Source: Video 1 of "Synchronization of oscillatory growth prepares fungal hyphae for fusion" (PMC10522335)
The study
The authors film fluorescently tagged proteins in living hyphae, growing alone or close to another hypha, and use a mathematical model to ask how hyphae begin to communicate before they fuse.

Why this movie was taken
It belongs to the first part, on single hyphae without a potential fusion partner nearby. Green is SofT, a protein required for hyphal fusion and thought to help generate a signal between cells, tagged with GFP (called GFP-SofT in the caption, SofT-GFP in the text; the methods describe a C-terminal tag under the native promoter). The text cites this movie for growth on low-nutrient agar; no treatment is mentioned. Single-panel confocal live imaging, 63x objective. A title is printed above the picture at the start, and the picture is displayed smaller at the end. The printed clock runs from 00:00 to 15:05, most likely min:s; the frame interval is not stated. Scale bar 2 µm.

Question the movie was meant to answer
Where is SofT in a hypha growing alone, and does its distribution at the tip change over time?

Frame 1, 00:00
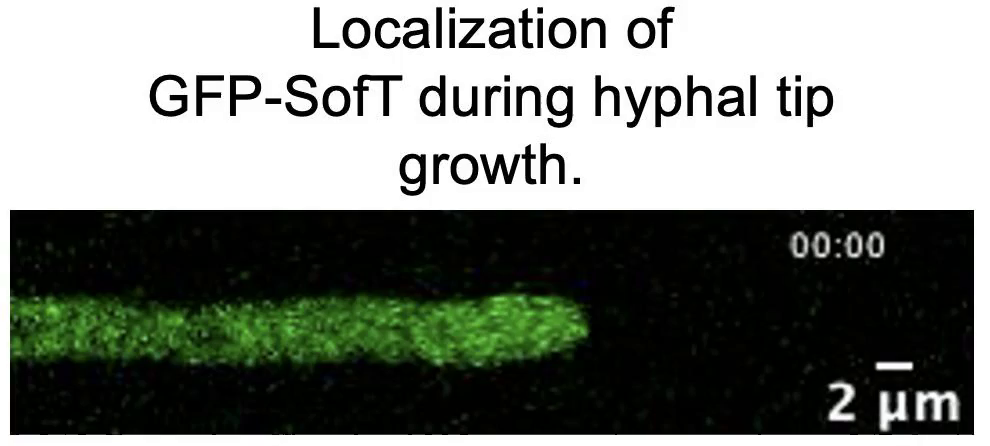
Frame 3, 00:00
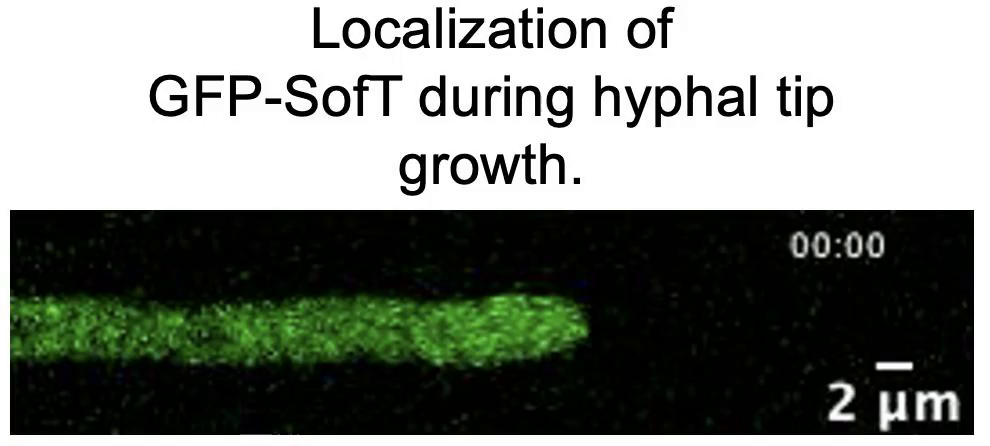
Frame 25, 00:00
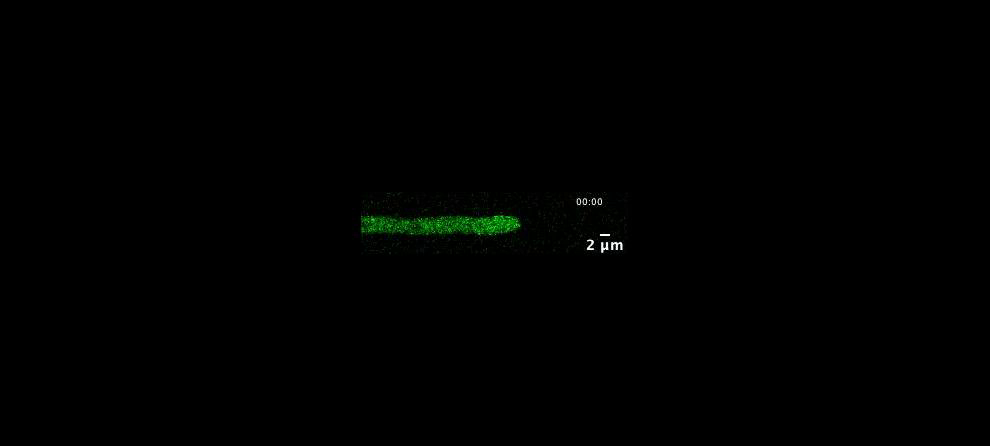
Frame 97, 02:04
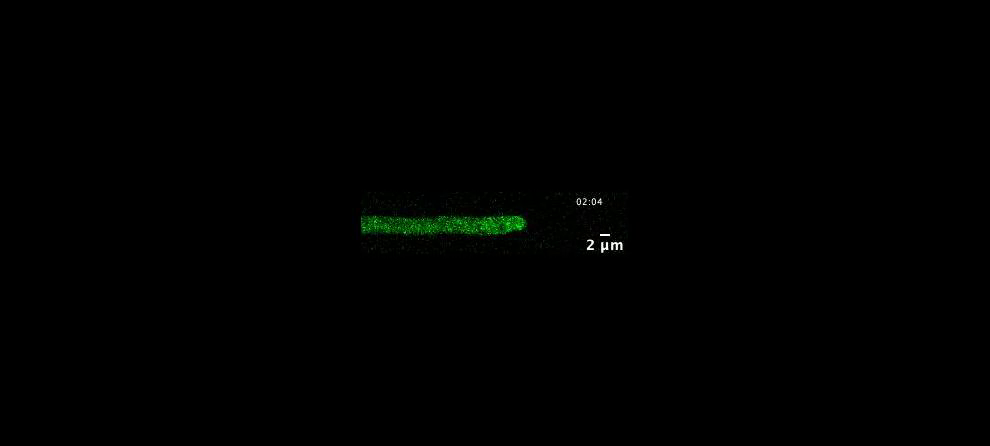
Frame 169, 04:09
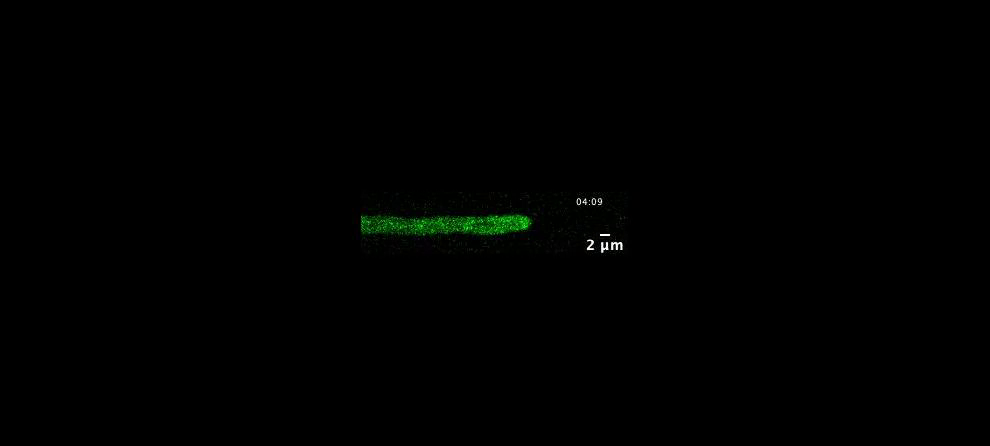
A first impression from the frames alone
SofT remains concentrated inside the tip for tens of seconds after the rim, longer than a freely diffusing protein should. Seen: in pulses one and two the rim comes first, and the core then fills so that the whole tip is brightest 10-20 s later (00:41-00:52, 03:28). The excess needs a further 20-40 s to disappear, and later pulses follow a similar order. Established knowledge: a small soluble protein normally spreads over a few micrometres within seconds. Inference: released SofT may not enter the free pool directly. It could be held in a large complex, on vesicles or endocytic carriers, in the vesicle cluster behind the apex or in a condensate, and this intermediate could provide the delay that the feedback needs. Alternatively, slow release keeps supplying the core, or out-of-focus membrane above and below fills it in projection.

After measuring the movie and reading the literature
Fusion protein refills the fungal tip first
In four filmed fungal threads, after pulses in which the fusion protein SofT gathers at the tip membrane, its signal inside the cell generally came back at the tip before it came back further along, leaving the tip briefly brighter for a few tens of seconds; slow release from the membrane can explain much of this, and whether SofT is also held back inside the cell was not tested.

What cannot be decided comes first. No photobleaching, photoactivation, z-stack or inert cytosolic marker is available, so why SofT lingers inside the tip is untested. Two modelling attempts did not measure its mobility.

What is seen is solid for the hyphae counted. SofT alternates between membrane and cytoplasm. In the main movie, 88 pictures 10.4 s apart, the tip interior is lowest when the rim is strongest, overshoots to 1.12-1.14 of its resting level 21-42 s later, and is level by about 70 s. It exceeds the shank in 6 of 6 pulses at 21, 31 and 42 s, although the excess weakens through the movie. To avoid alignment bias I realigned on the shank minimum: the tip half-recovers first in 5/6 pulses here, 3/3 in video 7 and 18/18 in video 2. Video 5 agrees in 4/4 pulses with an approximate scale. Against this, the excess itself is not significant in video 7 (3/4, p=0.24), and video 4 is too slow.

One correction matters. The core does not fill after the rim has gone. Rim contrast is still 0.16 at 21 s and 0.10 at 31 s, and is lost at about 42 s; mean core excess is 0.13 then and 0.03 ten seconds later. "Longer than a freely diffusing protein should" assumes sudden release, which the rim contradicts. Still, pulses 1 and 3 keep an excess of 0.15 at 52 s, and a release model with fast diffusion gives too small a peak (0.04-0.10 against 0.24). A slow intermediate is therefore disfavoured, not excluded (about 20%). I prefer prolonged tip-first release into a mobile pool (about 65%). Out-of-focus membrane is unlikely because rim and core move in opposite directions.

The interior also empties along the visible shank, to 0.64-0.83 out to 26 µm. I earlier read this as near-synchronous capture by side walls. The test went against it: shank minima lag by a median 10-21 s and the shank rim does not rise. How the shank empties is unexplained.

The source paper reports the membrane pulses and measures them at the edge or apex; its model has a falling cytoplasmic component but no space and no described return. N. crassa SO and HAM-5 are known to move between cytoplasm and tip, without interior kinetics in the passages read. What remains new is modest: the interior time course and its tip-before-shank order in up to four hyphae. Photoactivation in the filled tip with fast z-stacks would decide the cause.

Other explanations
1. Slow intermediate (large complex, vesicles, endocytic carriers, condensate), about 20%. For: instant release with D of 5 or more would erase the excess within 10-20 s, yet it lasts about 30 s; release model underestimates the peak; 2/6 pulses keep an excess at +52 s. Against: release is not instant, the mean excess is nearly gone about 10 s after rim contrast, very low D fits the late decay poorly, no discrete bodies seen in the filled tip.
2. Flow or directed transport toward the tip, about 8%. For: tip fills first. Against: shank is low, not enriched, just before the tip fills. No flow marker; untested.
3. Out-of-focus membrane above and below, about 5%. Against: core is lowest when the rim is highest. Not excluded if upper and lower membrane label later; no z-stack.
4. Focus, illumination, bleaching or display, about 2%. Against: rim and core move oppositely at the tip, and the order recurs in other movies. MakB in video 7 is a weak control because it oscillates too.

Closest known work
Nearest opened: PMC10522335 (source): same protein and pulses; membrane recruitment measured, interior not. Left as new: the interior excess, its timing against the rim, and tip-before-shank recovery.
PMC13075794 (opened in passages): N. crassa SO moves from cytoplasm to tip membrane and is released after 4-6 min; GFP-EOP-1 cycles in single cells. Same recruitment-release cycle; no interior kinetics in those passages.
PMC4238974 (opened in passages): HAM-5 oscillates between cytoplasm and tips, with cytoplasmic puncta becoming fewer and signal more dispersed in the partner; SO alternates with it. Shows that a fusion scaffold can sit in cytoplasmic puncta, but gives no SO interior kinetics or mobility.
PMC7464287 (abstract only): fission-yeast Cdc42 oscillation model with a limiting cytosolic pool; same general idea, different protein.
PMC11263330 (opened in passages): GFP diffusion in mammalian cells; background only.
Older closed-access papers could not be searched.

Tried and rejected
Whole-hypha synchronous capture: rejected as a claim. Falling-phase lag was 0 s in video 2 and 0-10 s in the main movie, but 7-21 s in video 7, and shank minima lag by a median 10-16 s (main), 21 s (video 7), 15 s (video 2). Shank rim at minimum averages 1.00, 0.84 and 0.97 and exceeds 1 in only 3/6, 0/3 and 5/18 pulses. Early tip recovery itself shifts these minima, so this test is not decisive, but the claim lacks support.
Estimating D: source unconstrained; passive fit from +21 s runs to the largest D because the shank refills itself.
Video 2 frame time was doubled in a check, corrected in checks. A check gave no output, rerun as 23. Weak rim/core maximum at 416 s dropped from six-pulse averages. Video 4 too slow. MakB rejected as inert control.
Caveat: pulses aligned on tip rim/core could bias the excess; hence the shank-aligned test in a check.

